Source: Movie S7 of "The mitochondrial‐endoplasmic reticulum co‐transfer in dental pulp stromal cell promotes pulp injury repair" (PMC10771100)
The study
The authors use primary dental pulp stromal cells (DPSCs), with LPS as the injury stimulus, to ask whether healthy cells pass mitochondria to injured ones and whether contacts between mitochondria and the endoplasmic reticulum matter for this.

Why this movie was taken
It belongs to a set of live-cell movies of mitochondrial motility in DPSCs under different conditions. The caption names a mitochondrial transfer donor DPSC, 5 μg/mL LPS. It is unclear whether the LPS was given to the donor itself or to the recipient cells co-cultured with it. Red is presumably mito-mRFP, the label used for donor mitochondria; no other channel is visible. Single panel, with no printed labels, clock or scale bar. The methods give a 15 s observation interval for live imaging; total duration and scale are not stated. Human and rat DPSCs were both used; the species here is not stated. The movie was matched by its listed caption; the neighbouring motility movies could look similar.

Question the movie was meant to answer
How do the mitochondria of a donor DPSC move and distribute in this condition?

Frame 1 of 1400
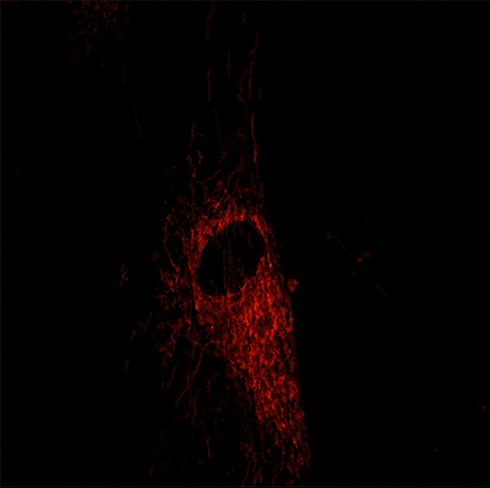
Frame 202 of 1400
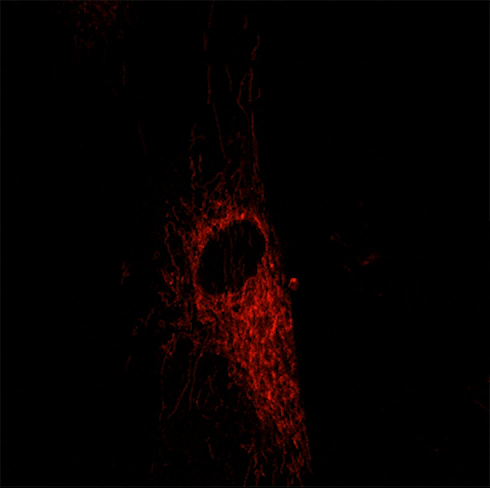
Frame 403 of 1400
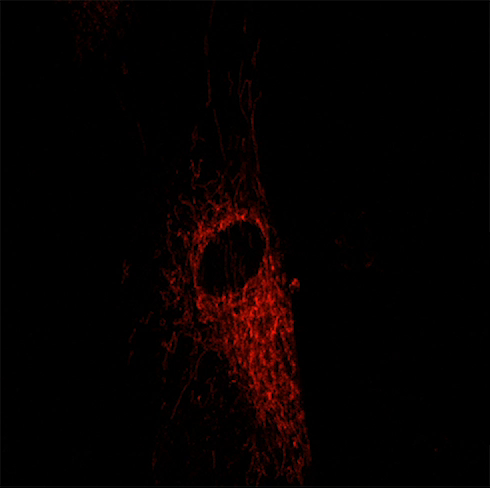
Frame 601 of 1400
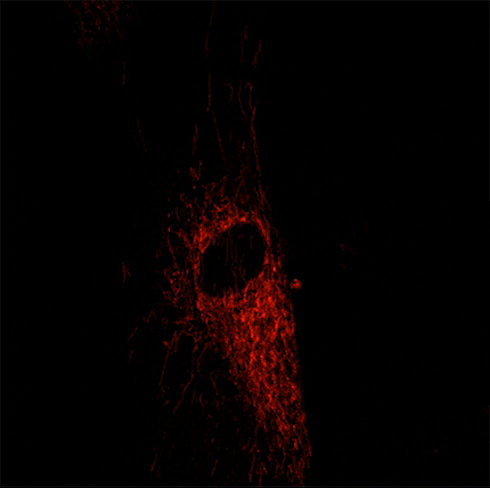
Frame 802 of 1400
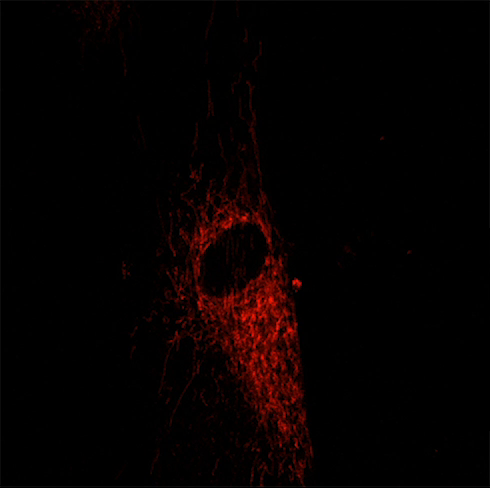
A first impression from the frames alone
Peripheral mitochondria converge on the nucleus from both ends while the dense reserve stays put. Seen: threads in the upper process move together toward the nucleus by about a quarter of the nuclear length, largely keeping their spacing. Isolated lower-flank pieces move inward by about a sixth. The neighbouring cell does not share this lengthwise shift, so stage drift is a poor explanation. Established: dynein moves mitochondria individually, with pauses, whereas cytoskeletal flow or shortening of a process carries embedded organelles together. Inference: the preserved spacing and the opposite directions at the two ends favour slow contraction or inward cytoskeletal flow. Mitochondrial motility measured in such a cell would then partly report cell mechanics. Whether LPS or illumination stress contributes is unknown.

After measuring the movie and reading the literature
One cell's outlying mitochondria drift slowly inward together
In one dental pulp cell filmed for about three minutes, mitochondria in the upper arm all crept toward the nucleus at roughly half a micrometre per minute while the dense mass hardly moved; whether the arm was shortening or the mitochondria were being carried could not be tested.

The cause cannot be settled here. The first reader's preferred explanation needs an image of the cell outline or cytoskeleton, and this movie shows only mitochondria in one cell.

What is seen is real for the upper process. The file holds 14 images over about 195 s. In 7 of 7 separate windows far up the process, mitochondria move toward the nucleus, by a median of 14 px, about a fifth of a nuclear length; movement fades to nothing at the nuclear rim. A synthetic contraction of this size was recovered by the same tracker. The dense mass stays nearly still (11 windows). The neighbouring cell shares the sideways drift but not the lengthwise movement, though it offers only two independent windows.

The lower end is weaker. All 9 separate windows on the flank approach the nucleus, but the median falls from 10 to 6 px when measured against the neighbour, because the nucleus is itself moving that way. Material beside the nucleus shifts in the same direction, some thread tips extend outward, and the lowest pieces look still. Convergence "from both ends" is therefore only partly supported.

Slow shortening of the process, or inward flow of the scaffold, remains my favoured reading at about 50%: the movement is shared, graded and roughly 0.45 µm/min on the figure's bar. A test in Movie S1 counts against relying on shared movement alone. There, mitochondria also travel together toward the cell body, yet the green-labelled process stays in place. That is transport, about 20 times faster than here. The difference in speed is the main reason not to call the S7 movement ordinary transport, and it is an inference. Sliding of the microtubule lattice is also possible.

Other movies give limited support. Clear slow inward movement at one end appears in 1 of 4 sister movies (S6). In S8 the cell body moves; S4 is weak once a second cell is separated; S5 cannot be measured. None is two-ended. With one cell per condition nothing can be said about LPS.

The paper shows this cell in Fig 3H and pools an undefined motility index. Figs 2D and 3B show inward movement in other cells, described as transfer. It does not describe the pattern in this cell. In neurites, graded bulk retraction of docked mitochondria at a similar speed is known (PMC5544698). What is left as new is one more example, in a pulp cell, with its cause untested, and a modest caution that motility scores should be corrected for movement of the cell.

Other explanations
1. Motor transport of mitochondria toward the nucleus, about 25%. For: S1; threads split, merge and change length. Against: S7 is about 20 times slower than S1 and smoothly graded.
2. Motors sliding the microtubule lattice with attached mitochondria, about 15%. Predicts the same field; not excluded.
3. Nuclear or cell-body movement. Explains about 4 px of the lower-flank approach and none of the upper (the nucleus moves away from the upper threads). In S8 it dominates: body moves 12-14 px, front about 0-6 px, background fixed.
4. Drift, focus, tilt or compression artefact, with other causes, about 10%. Lengthwise motion is not shared with the neighbour, but that reference has only 2 independent windows; tilt of the process in a single plane cannot be excluded.
5. LPS effect: cannot be tested with one cell per condition. A similar one-ended movement in S6, whose caption names no LPS, gives no support for it.
6. Light stress: untested.

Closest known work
Nearest: PMC5544698 (passages opened). In chick neurites, docked mitochondria move in bulk with microtubules; after nocodazole growth cones retract at -27 µm/h and distal docked mitochondria retract with a graded profile. Same: slow, graded, collective, about 0.45 µm/min. Differs: neurons, drug, scaffold imaged. Left as new: only an undrugged pulp cell showing a similar pattern, without the scaffold seen.
PMC3823856 (passages opened): docked mitochondria as markers of bulk cytoskeletal movement; opposite direction.
PMC10008531 (passages opened): filaments transmit forces to mitochondria in Xenopus cells; no whole-process inward drift in the passages read.
PMC10550287 (abstract only): Mfn2 loss overactivates RhoA and myosin II in fibroblasts; no such movement shown.

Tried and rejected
My first count of one-ended approach in 3 of 4 movies was too generous. S4: the strongest tracks (20-28 px) belong to the end of a second cell whose nucleus is not identified; in the main cell only a few pieces at x 460-470 move -6 to +0.6 px while the nucleus moves about +8, without a background reference. S6: right tips move inward, median 13.4 px in 42 overlapping tracks, but left tips are mixed, -8 to +25 px (24 tracks), so it is not two-ended. S5 and far tracks in S6 and S8 hit static background. Stage drift as whole cause: rejected for lengthwise motion. Rigid rotation: disfavoured. Column kymographs: too few time points to give separate speeds. Lowest flank and right-hand debris: correlations too low. S1: the first and last red steps failed (correlation 0.42, 0.17), and about 22 px of downward cell-body shift was not subtracted. Thread bending was not quantified.

